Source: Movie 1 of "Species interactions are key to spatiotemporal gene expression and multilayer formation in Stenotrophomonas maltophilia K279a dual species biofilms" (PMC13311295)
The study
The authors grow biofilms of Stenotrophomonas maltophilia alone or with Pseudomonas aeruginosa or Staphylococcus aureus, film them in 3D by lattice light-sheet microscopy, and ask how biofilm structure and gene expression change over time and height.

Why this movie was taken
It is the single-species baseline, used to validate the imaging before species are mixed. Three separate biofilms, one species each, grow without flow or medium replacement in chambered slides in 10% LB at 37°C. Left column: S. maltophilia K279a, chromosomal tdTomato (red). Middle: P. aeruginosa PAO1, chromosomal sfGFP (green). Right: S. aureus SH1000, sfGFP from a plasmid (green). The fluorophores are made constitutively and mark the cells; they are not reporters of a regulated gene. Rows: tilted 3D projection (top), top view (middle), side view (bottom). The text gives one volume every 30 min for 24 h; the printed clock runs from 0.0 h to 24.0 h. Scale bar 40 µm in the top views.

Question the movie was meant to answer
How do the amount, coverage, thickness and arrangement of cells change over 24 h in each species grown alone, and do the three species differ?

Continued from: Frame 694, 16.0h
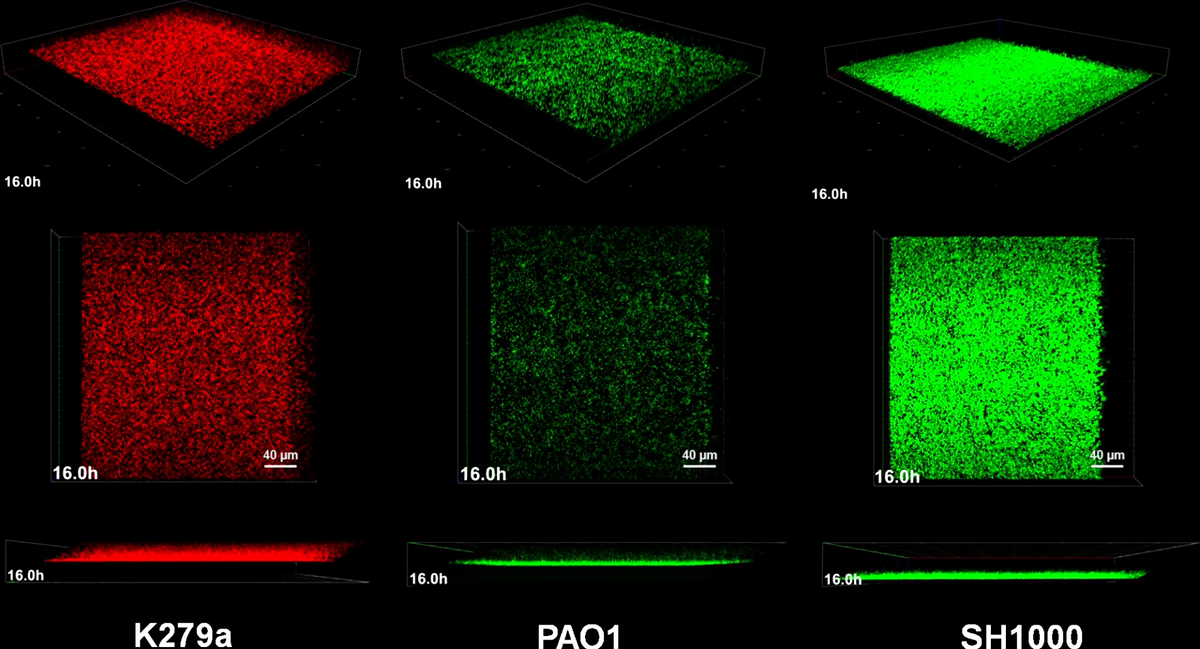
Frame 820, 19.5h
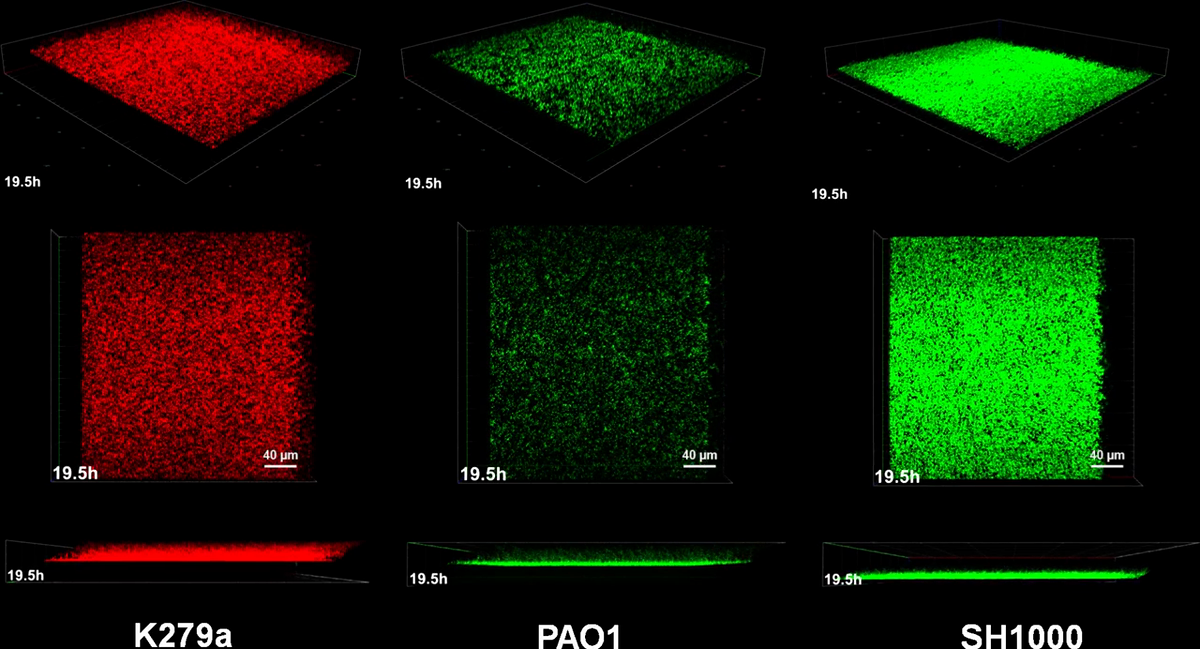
S. maltophilia keeps thickening slowly. Cells fill the loose upper haze step by step, and by 19.5 h the dense part of the side profile reaches higher, leaving only a thin ragged fringe near the top of the displayed volume. The surface stays flat and becomes slightly brighter and coarser. Daughters are probably still stacking and drifting cells still being captured faster than cells leave, though more tdTomato per cell could make dim upper cells visible and exaggerate the gain.

P. aeruginosa gains cells above its base rather than on it. The haze becomes clearly fuller by 19.0–19.5 h, perhaps cells swimming, loosely held or embedded in unlabelled matrix there, but no mounds form. It rises steadily while the base dims to 17.5 h and brightens at 18.5 h, so it is not simply light from the base. Those basal swings follow the layer's height in the scan, including the step at 18.0 h, and show no lasting gain in cover.

S. aureus remains a thin layer. Its remaining gaps are few and shallow and now barely change, so little space is left and growth within the sheet has nearly stopped.

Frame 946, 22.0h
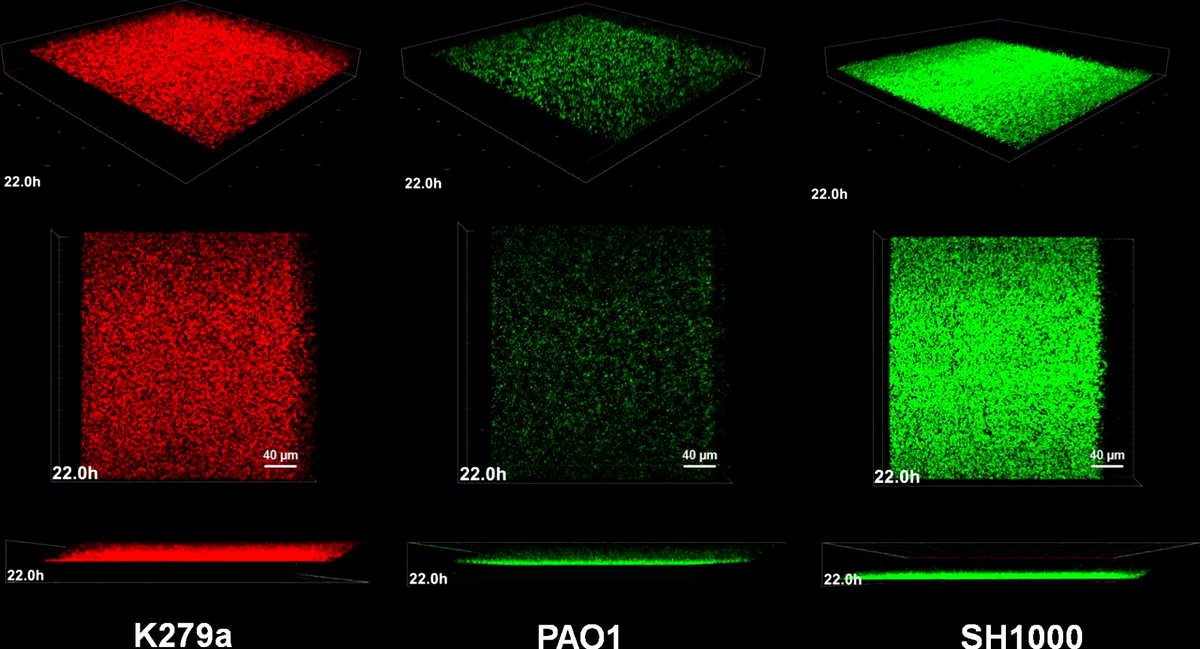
S. maltophilia finishes most of its visible consolidation in this interval. The side profile of its multilayered biofilm fills slightly until about 20.5 h and then stays a thick, flat band, while the surface becomes a little brighter and coarser until about 21.5 h. Cells were probably still packing into spaces in the upper layers at first, although more tdTomato per cell could give the same look. Because the band already lies close to the top of the displayed volume, a height plateau cannot be claimed.

P. aeruginosa continues to fill the haze above its base, which is clearly fuller by 22.0 h. Its base dims gradually over the same hours, but the layer's height in the scan drifts as in earlier dips, so this does not show cells leaving the surface. The haze could come from daughters released by the basal cells, since starved P. aeruginosa biofilms release cells in other studies (PMC3419228), or from growth of cells already in the fluid; the movie cannot separate these.

S. aureus keeps the same cover and thin profile, with only faint gaps left, so its layer is nearly static.

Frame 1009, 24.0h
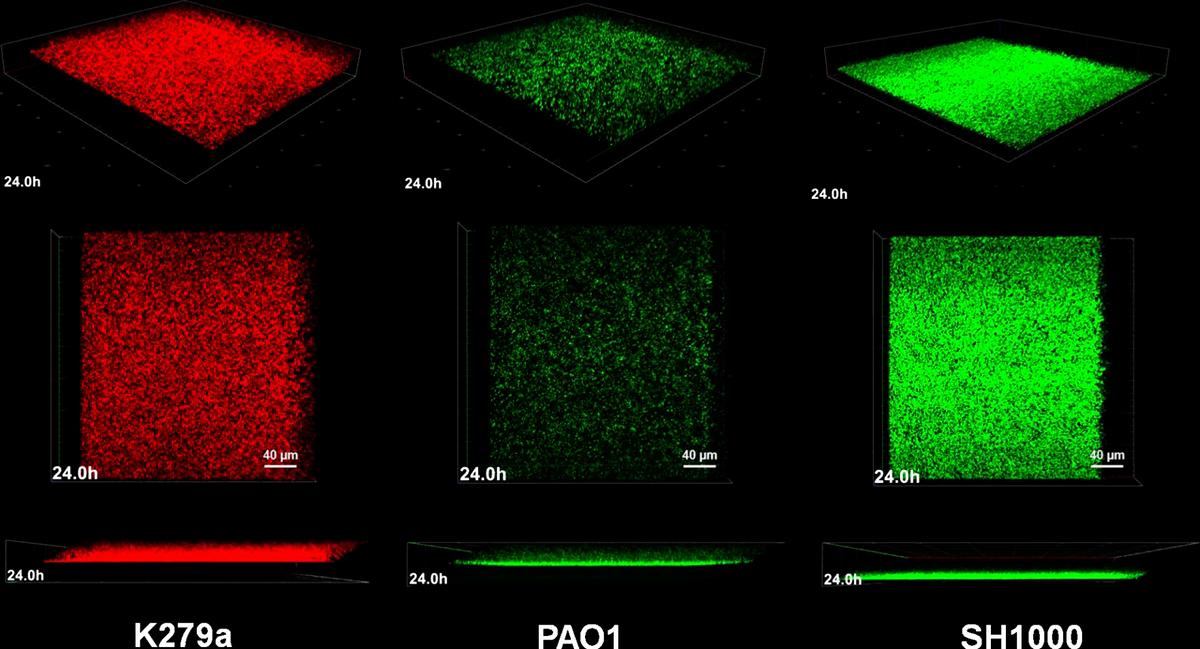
S. maltophilia and S. aureus end the 24 h near a steady state, with growth probably slow or balanced by loss as the unreplaced medium runs down. S. maltophilia keeps its thick, flat, evenly packed band, with no clear gain in density or height since 22.0 h, although a rise near the top of the displayed volume could still be missed. S. aureus keeps its thin, almost closed layer, and many of its groups are still where they were hours earlier.

P. aeruginosa is the exception: the haze of cells above its base still thickens slightly. Its base brightens at 23.0 h as the layer's height in the scan shifts, then dims slightly, so this is no evidence of growth or rearrangement.

Over the day, S. maltophilia covered the glass first and later built upward. S. aureus filled the surface by about 3–4 h, locked into place by about 6 h and slowly closed its gaps, but barely stacked. P. aeruginosa spread into a thin, dim mesh by about 2.5 h, then added a loose haze above it without mounds. The movie does not show whether nutrients, oxygen or adhesion set these differences.

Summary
Each species starts as attached cells on glass and builds by settling, division and adhesion in unreplaced medium. S. maltophilia begins as sparse threads, covers most of the glass by 1.0 h, probably largely by settling, and forms a thin carpet by 1.5–2.0 h. The carpet dims to about 3.0 h, as dividing cells probably dilute their tdTomato. A sparse haze appears above it by about 7 h; cells then fill that space, fastest from 10 to 12 h and slowly to about 20 h, making a thick, flat multilayer. S. aureus joins scattered clumps of cocci into a near-continuous layer by 3–4 h. From about 6 h its cells hardly move, and its gaps slowly close to about 18 h with little gain in height. P. aeruginosa spreads as dividing, dimming rods into a thin, near-continuous mesh by about 2.5 h. From about 7–9 h it adds a haze of cells above the base, which thickens steadily to 24 h without mounds. Jumps in its basal brightness follow shifts of the layer's height in the scan, not growth or loss. By 24.0 h the other two change little, probably because growth slows or loss balances it. The matrix is unlabelled, so only cells are followed.

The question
The movie answers this partly. All three species spread over the glass in the first 3–4 h, then differ in height: S. maltophilia stacks late into a dense band (10.0–20.5 h), S. aureus stays a thin sheet whose cells keep their places (6.0–24.0 h), and P. aeruginosa keeps a thin mesh under a loose, growing haze (9.0–24.0 h). Amount is less certain, because brightness is not comparable between strains, fluorescence per cell may change, P. aeruginosa cells are dim on this display, and the very bright S. aureus display could hide packing. S. maltophilia and the P. aeruginosa haze approach the top of the displayed volume, so final thickness may be underestimated. One field per species shows no variation between replicates.

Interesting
1. S. maltophilia begins with long threads. One keeps its lower hook fixed from 0.0 h to about 12 h, while its upper arm bends and it dims less than the carpet. Filaments or chains might aid early attachment; K279a grows in long chains in exponential phase under ampicillin in other work (PMC4667094). Their presence is fairly certain, their role a guess. Membrane and DNA stains would separate filaments from chains; faster imaging would show their fate.

2. S. maltophilia waits at least 5 h between covering the glass and stacking. Its carpet reshuffles between views at 2–4 h but becomes more persistent by about 6 h, so firmer holding comes before stacking. This could reflect matrix build-up, a regulated switch or changing oxygen. The delay is fairly certain, though dim upper cells could have been missed earlier. Matrix stains, oxygen sensors and replacing the medium at about 6 h would test this.

3. P. aeruginosa's haze thickens steadily while its base gains little. The haze does not follow the base's brightness swings, so out-of-focus light is unlikely to explain it. Its cells may be swimming, loosely suspended or held in matrix; the haze is fairly certain, its nature unknown. Fast imaging, gentle washing and a flagellar mutant would distinguish these.

